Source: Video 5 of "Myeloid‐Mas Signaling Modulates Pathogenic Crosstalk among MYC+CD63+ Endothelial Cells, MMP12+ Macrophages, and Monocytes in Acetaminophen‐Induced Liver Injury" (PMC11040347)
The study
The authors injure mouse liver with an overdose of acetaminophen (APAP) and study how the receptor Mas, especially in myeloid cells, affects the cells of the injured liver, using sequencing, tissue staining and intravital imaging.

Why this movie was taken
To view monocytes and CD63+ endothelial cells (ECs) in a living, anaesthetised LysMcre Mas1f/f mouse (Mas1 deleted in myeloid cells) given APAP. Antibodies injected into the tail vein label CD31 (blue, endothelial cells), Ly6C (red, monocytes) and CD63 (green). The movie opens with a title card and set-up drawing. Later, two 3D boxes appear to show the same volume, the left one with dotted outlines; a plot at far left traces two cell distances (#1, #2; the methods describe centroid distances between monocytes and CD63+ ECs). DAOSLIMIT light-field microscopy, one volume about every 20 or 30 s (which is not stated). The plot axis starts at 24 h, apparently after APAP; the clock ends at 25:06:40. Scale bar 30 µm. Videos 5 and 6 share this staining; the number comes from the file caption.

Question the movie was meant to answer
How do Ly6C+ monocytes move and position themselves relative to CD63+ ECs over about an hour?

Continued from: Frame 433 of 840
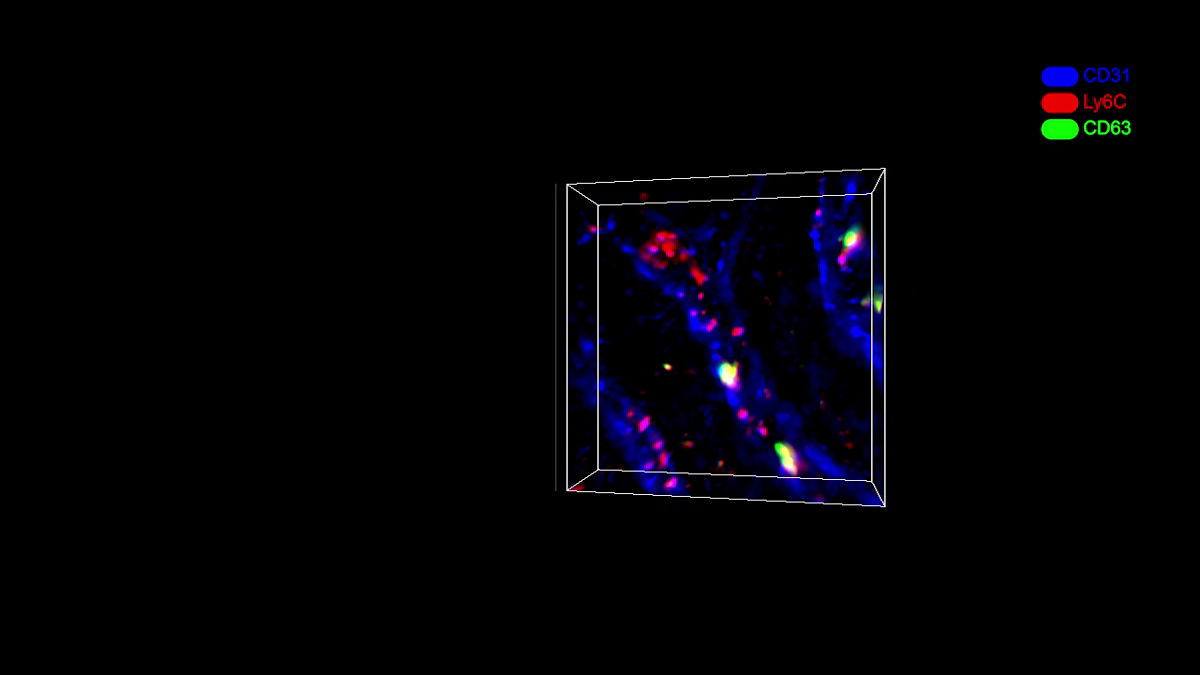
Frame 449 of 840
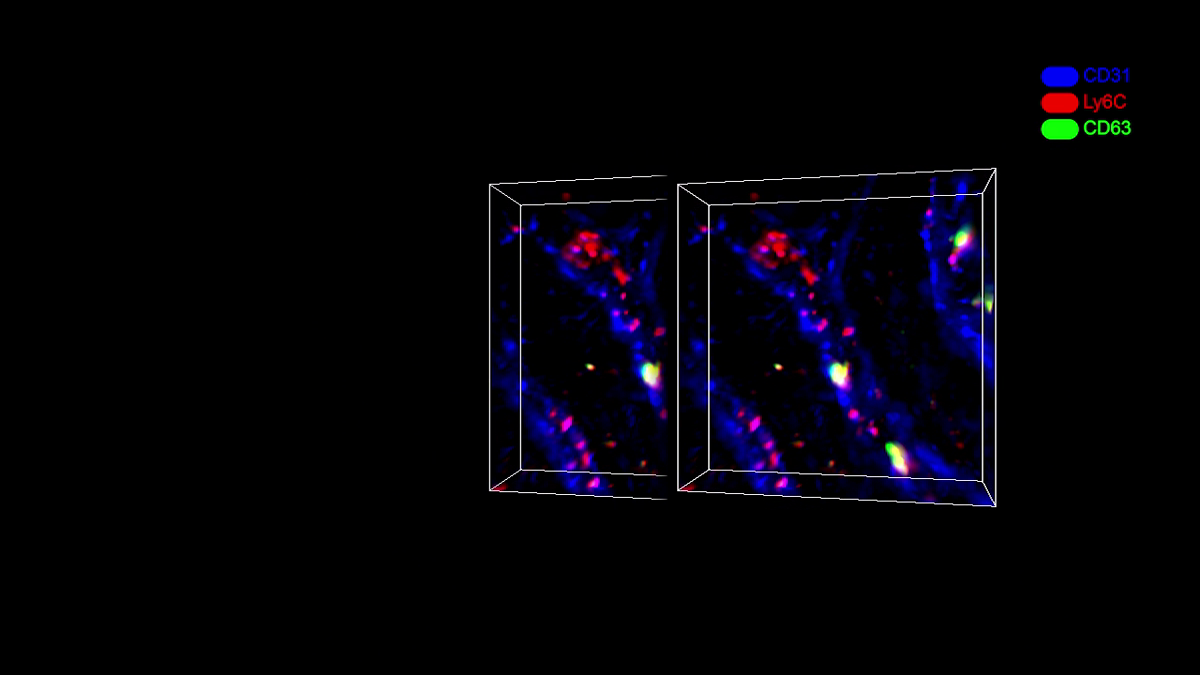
The monocytes and endothelium did not visibly change. The same small group of sinusoids is being shown a second time: the Ly6C ring-like cluster, the beads along the middle sinusoid and the overlapped CD63+ body recur in identical places in the emerging copy. These are the same cells, not newly recruited monocytes or an independent piece of liver, and no time appears to have passed.

The pairing is probably preparation for outlining cells and measuring between them. How those distances should be read depends on the cells. Two separate cells touching would usually keep their centres several micrometres apart, whereas a single cell carrying both Ly6C and CD63 would give a distance near zero. The almost fully overlapped body in the middle sinusoid is therefore the harder one to interpret, while the bodies with Ly6C offset to one end or side are better candidates for a monocyte beside CD63+ endothelium.

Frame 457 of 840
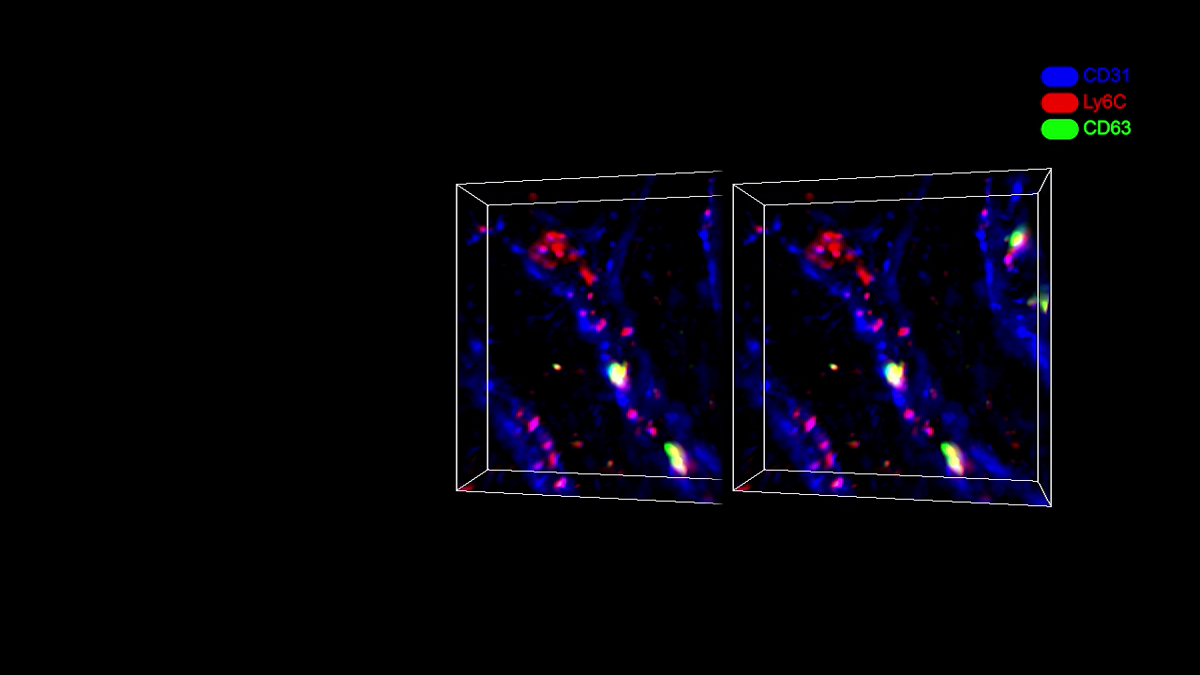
The monocytes and endothelium did not visibly change. The second copy has simply uncovered more of the same sinusoids, including the elongated body whose CD63-rich side is offset from its mixed Ly6C signal, and everything matches the first copy, so no time appears to have passed.

The held view does offer a useful internal comparison. The neighbouring sinusoid carries a row of Ly6C beads with almost no CD63, and the ring-like Ly6C cluster also lacks it. Ly6C+ cells or fragments can therefore sit along the vessel lining without a detectable CD63+ partner, so CD63 is unlikely to be the only thing holding them there. Accessible CD63 below detection remains possible.

Conversely, every large CD63+ body in the box, apart from the one cut off at its edge, has clear Ly6C signal on or against it. That fits preferential association, but so few bodies in a chosen region cannot establish it.

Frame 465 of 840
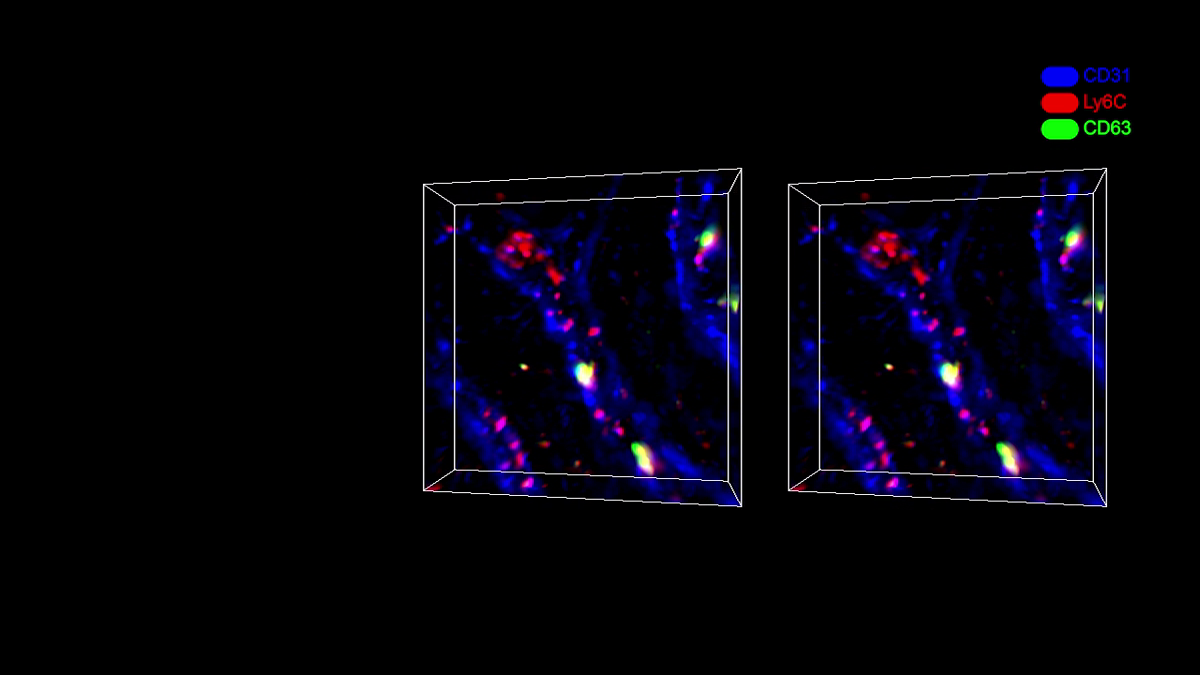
The monocytes and endothelium did not visibly change. Both copies now show the complete boxed group of sinusoids with the same cells in the same places, so this still appears to be the opening time point.

The full view separates two kinds of Ly6C signal. The ring-like cluster is mostly Ly6C with little CD31, as expected of leukocytes distinct from the endothelium. Most beads along the sinusoids carry CD31 as well, so they are either closely pressed to the wall or part of it, such as Ly6C on endothelial cells. The cluster is therefore the stronger candidate for monocytes, yet it has no obvious CD63+ partner.

The CD63+ body on the far vessel is also less clear-cut than I suggested: Ly6C overlaps its core as well as extending from one end, and that extension overlaps CD31. It could be a monocyte touching endothelium or a Ly6C-bearing endothelial cell. Whether the Ly6C part later moves independently would help decide.

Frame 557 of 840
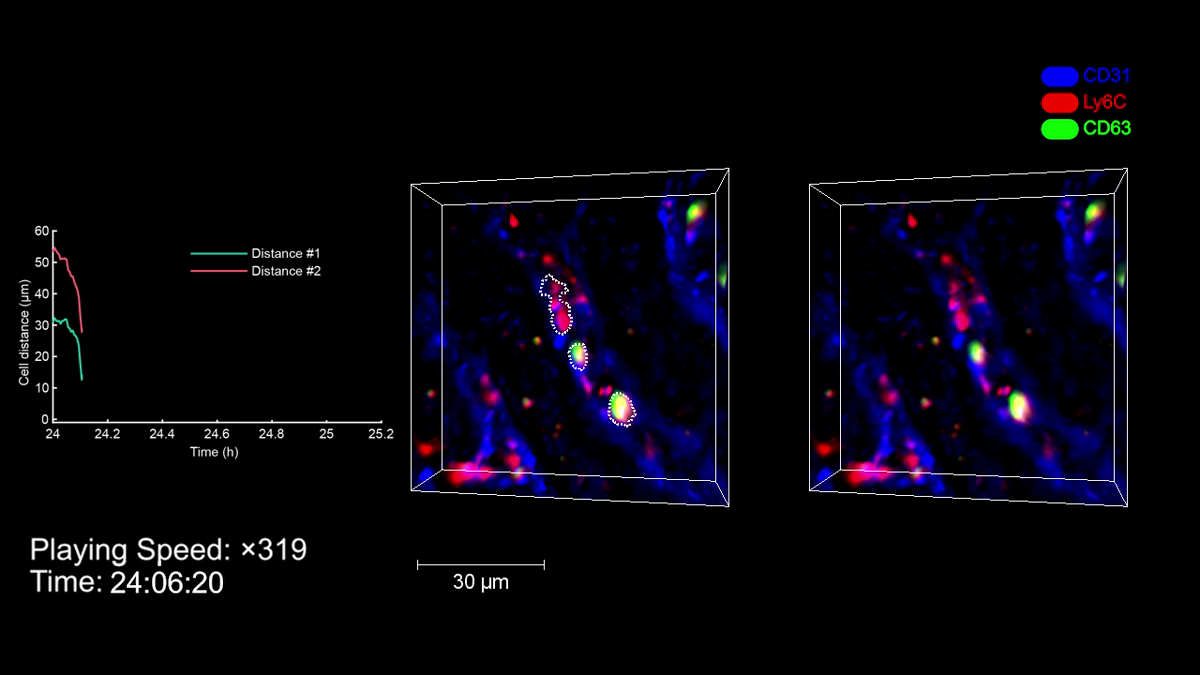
The outlined Ly6C+ monocyte advances along its sinusoid toward CD63+ cells outlined as endothelium, and its front piece goes first. That compact Ly6C+ piece, outlined with the ring-like body at the start, runs ahead about 12 µm in three minutes, then stops roughly 9 µm from the nearer CD63+ cell. CD31+ vessels shift by less than 1 µm meanwhile, so this is cell movement. About 4 µm per minute suits crawling along the wall, probably integrin-dependent, and a chemokine or adhesion cue could guide it. The piece could be a leading lobe or a separate small cell.

The outline drops this piece during its run, so the plotted distances barely change before 24:03. The ring-like body then stretches into a narrow chain and the outline takes the front piece back in, which sharpens the fall. By 24:06:20 the distances have gone from about 32 to 13 µm and 55 to 28 µm. The nearer cell, arrowed #2, matches the Distance #1 trace, so the labels seem swapped.

Tissue shift contributes to this later fall: the vessels slide about 6 µm after 24:03, and a large Ly6C patch appears in the neighbouring sinusoid. The two CD63+ bodies also draw closer, from roughly 23 to 16 µm, supporting convergence of the original pair by tissue deformation or their own movement.

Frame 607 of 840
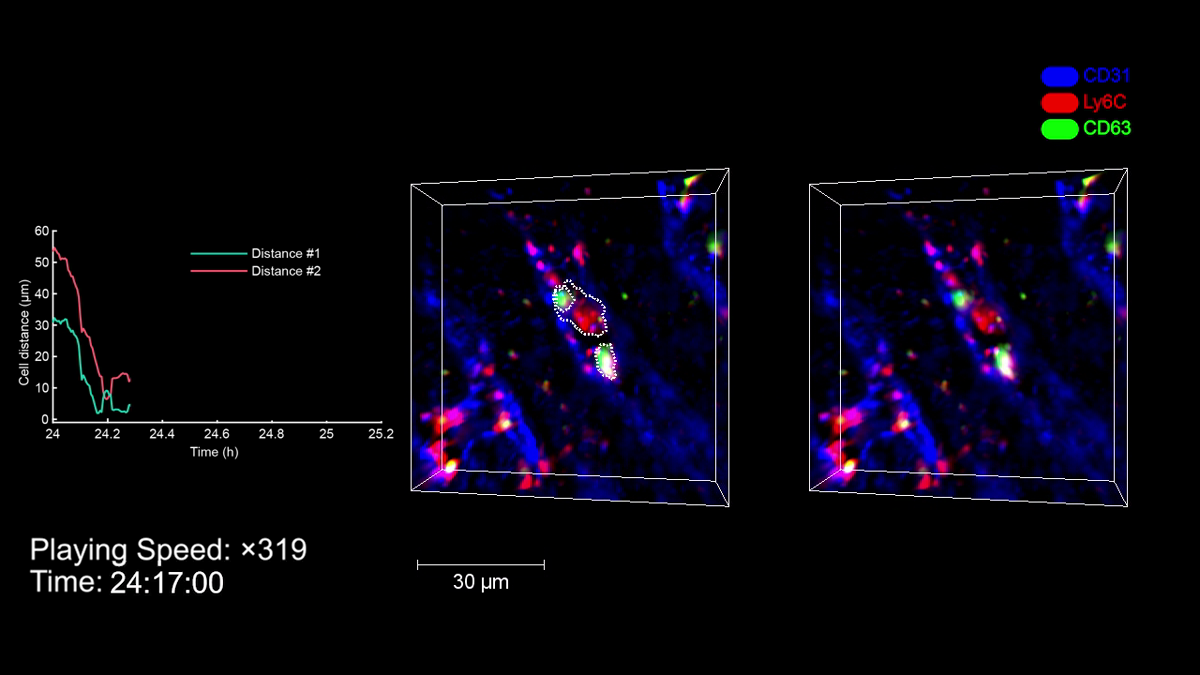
The Ly6C+ monocyte reaches the nearer CD63+ cell, moves past it and touches the second, then settles between them, closer to the first. By 24:09:40 its elongated body covers the first cell and stretches toward the second, and at 24:11:40 it spans both. Within about two minutes it draws away from the second, and the distances settle near 3-5 and 12-14 µm while it becomes a compact oval. This fits protrusion and partial retraction by a crawling cell, with adhesion to the first CD63+ cell probably holding it. The outline also gains and loses fragments, so part of the rapid rebound may be segmentation.

The CD63+ cells stay about 16-17 µm apart while shifting roughly 12 µm back along the sinusoid, and the far vessel shifts the same way, so much of the approach is tissue moving past a monocyte that keeps its place.

Ly6C overlap on the first CD63+ cell falls by 24:17:00, favouring two separate cells there. The second still carries all three markers.

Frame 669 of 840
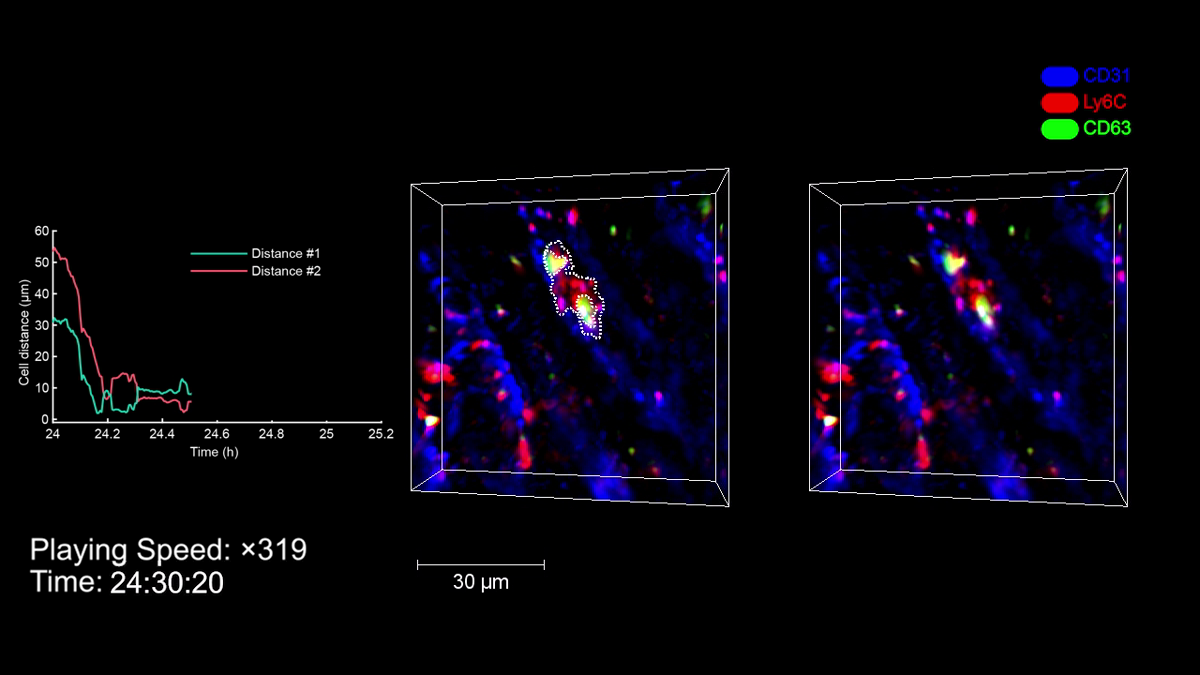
The Ly6C+ monocyte shifts its main attachment from the first CD63+ cell to the second, then stays stretched between them. By 24:19:20 its dimmer, wider body reaches the second cell, and the distances cross, settling near 9 and 7 µm. The body itself moves only a few micrometres. The outline now also takes in Ly6C that already lay around the second cell, so segmentation probably sharpens the jump.

About nine minutes of near-constant distance suits an adherent cell probing both neighbours rather than patrolling past. Around 24:28 the outline lets go of the first cell and then spans both again by 24:30:20, as protrusion and retraction or flickering thin signal would produce. The CD63+ cells close from about 16 to 13 µm late on, while the whole group and the neighbouring sinusoid drift together.

My view that adhesion to the first cell holds the monocyte now looks too specific. Ly6C also returns strongly onto that cell, so its earlier loss is weaker evidence for two separate cells.

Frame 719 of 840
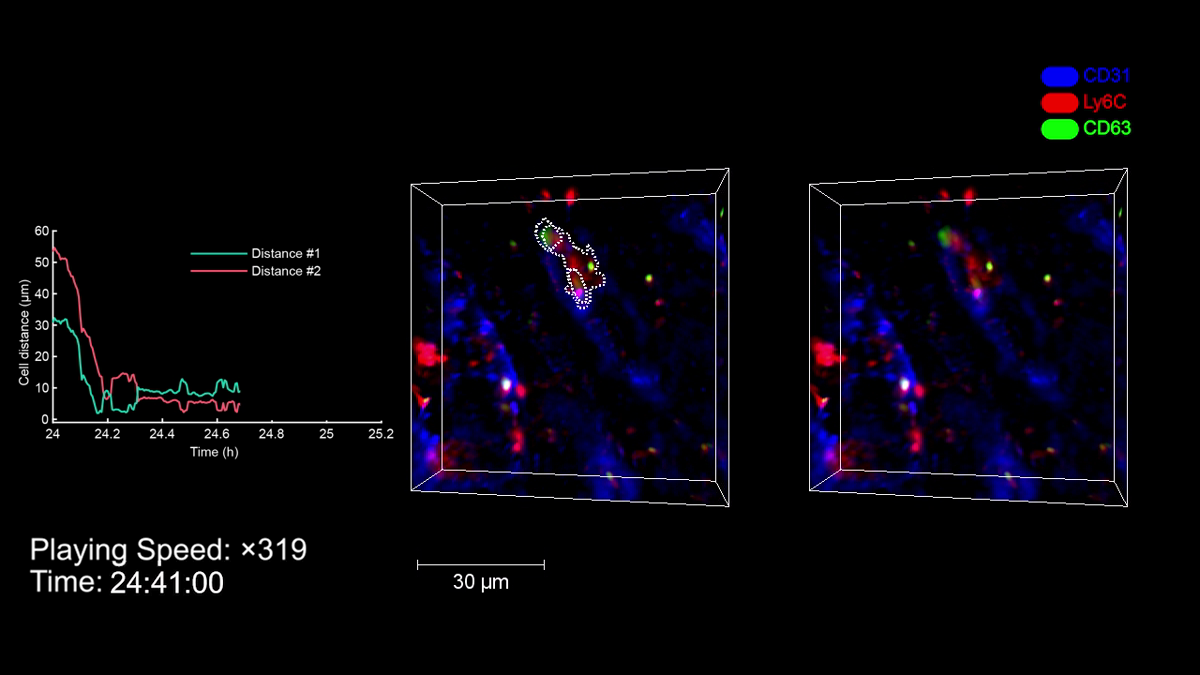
The Ly6C+ monocyte stays with the two CD63+ cells, nearer the second, for another ten minutes. Its distances only fluctuate, around 8-13 and 3-7 µm, while the CD63+ cells stay about 13-16 µm apart and the group drifts several micrometres along the sinusoid. That is local association rather than patrolling. From about 24:36 to 24:38 the outline again leaves the first cell, then reaches it by 24:39:20; a protrusion could withdraw and return, but thin, dim signal crossing the outline threshold would look the same.

The clearer change is that CD63 fades on both cells, mainly after 24:38 and most on the second, which ends with mainly CD31 and Ly6C. The monocyte and the surrounding CD31 dim too, while a spot carrying all three markers stays bright in the neighbouring sinusoid. Uniform bleaching therefore fits poorly; a depth shift is likelier than both cells internalising CD63 together, though uptake or shedding remains possible. A small, bright CD63+ spot overlaps the monocyte, as one already did before this interval, perhaps a platelet or vesicle.

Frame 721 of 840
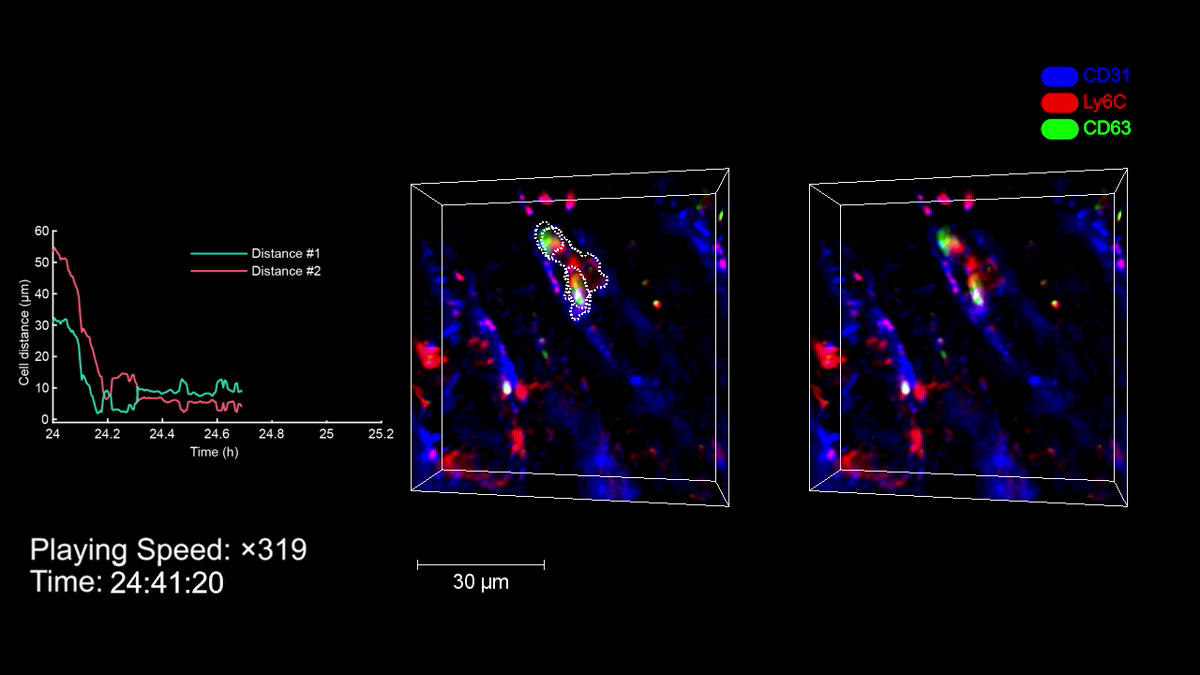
The two CD63+ cells regain their CD63 signal within 20 seconds, so the preceding fade was probably not a lasting loss of the protein by uptake or shedding. The second cell goes from mainly CD31 and Ly6C back to a bright body carrying all three markers, and the first brightens too. Delivering fresh CD63 to the surface of both cells at once, and labelling it, would be unlikely this quickly.

Other structures switch at the same moment. Ly6C brightens between the two cells, a thin CD31+Ly6C+ strand appears along the sinusoid wall, and the small CD63+ spot over the monocyte nearly vanishes. Meanwhile the bright triple-positive spot in the neighbouring sinusoid barely moves. A small shift of tissue depth, perhaps with breathing, fits best.

The monocyte stays between both cells, still nearer the second, with distances of roughly 10 and 4 µm. Ly6C again overlaps the second cell's CD63, so whether they are separate cells remains unresolved.

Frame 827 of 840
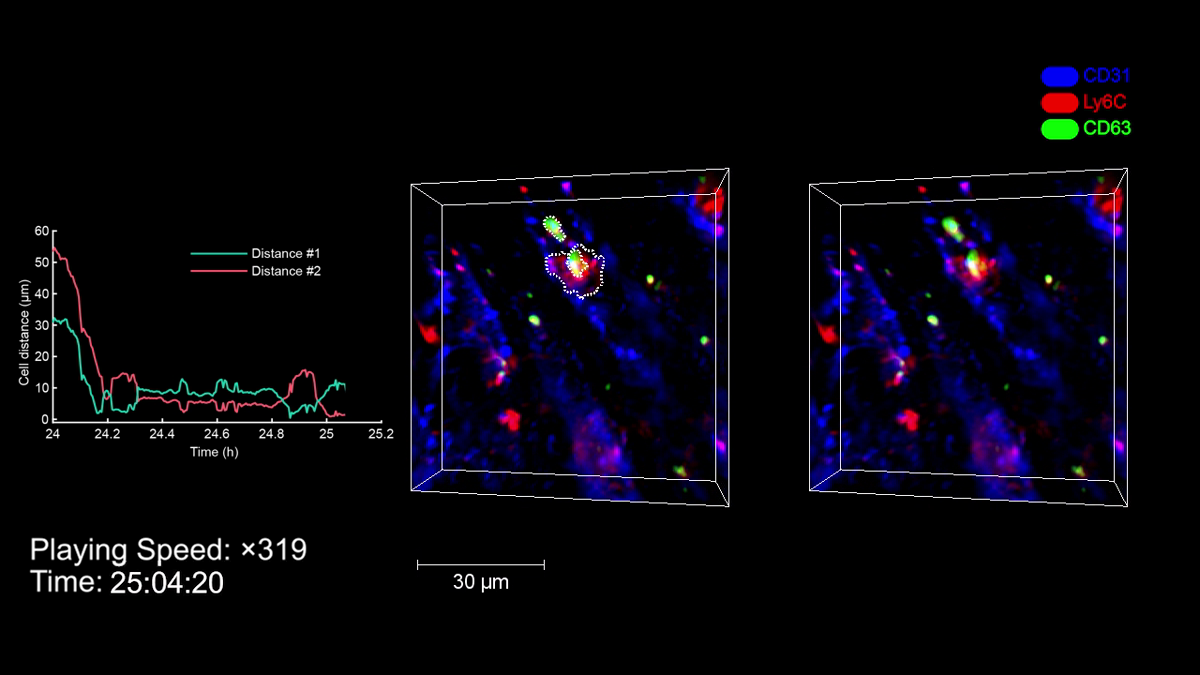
The Ly6C+ monocyte crawls back and forth between the two CD63+ cells while staying attached to the pair. For about eight minutes it straddles both, nearer the second, and the two CD63+ cells then close from about 14 to 10 µm. By 24:52:40 the monocyte stretches over and past the first, and by 24:57:00 most of its Ly6C lies beyond that cell, about 15 µm from the second. It then returns, spanning both by 25:00:20, and ends spread around the second (1-2 µm) and off the first (about 11 µm).

The CD63+ cells shift only 1-2 µm during this excursion and return, so tissue drift alone cannot explain the reversal. Renewable adhesion, perhaps guided by local chemokine, would allow it. However, the outline picks up Ly6C at the volume's edge, so part of the excursion may belong to another cell.

Each CD63+ cell stays bright when Ly6C leaves it, which now favours separate cells over double-positive ones. The final near-zero distance fits a monocyte wrapped over its neighbour, though engulfment of a CD63+ fragment is possible.

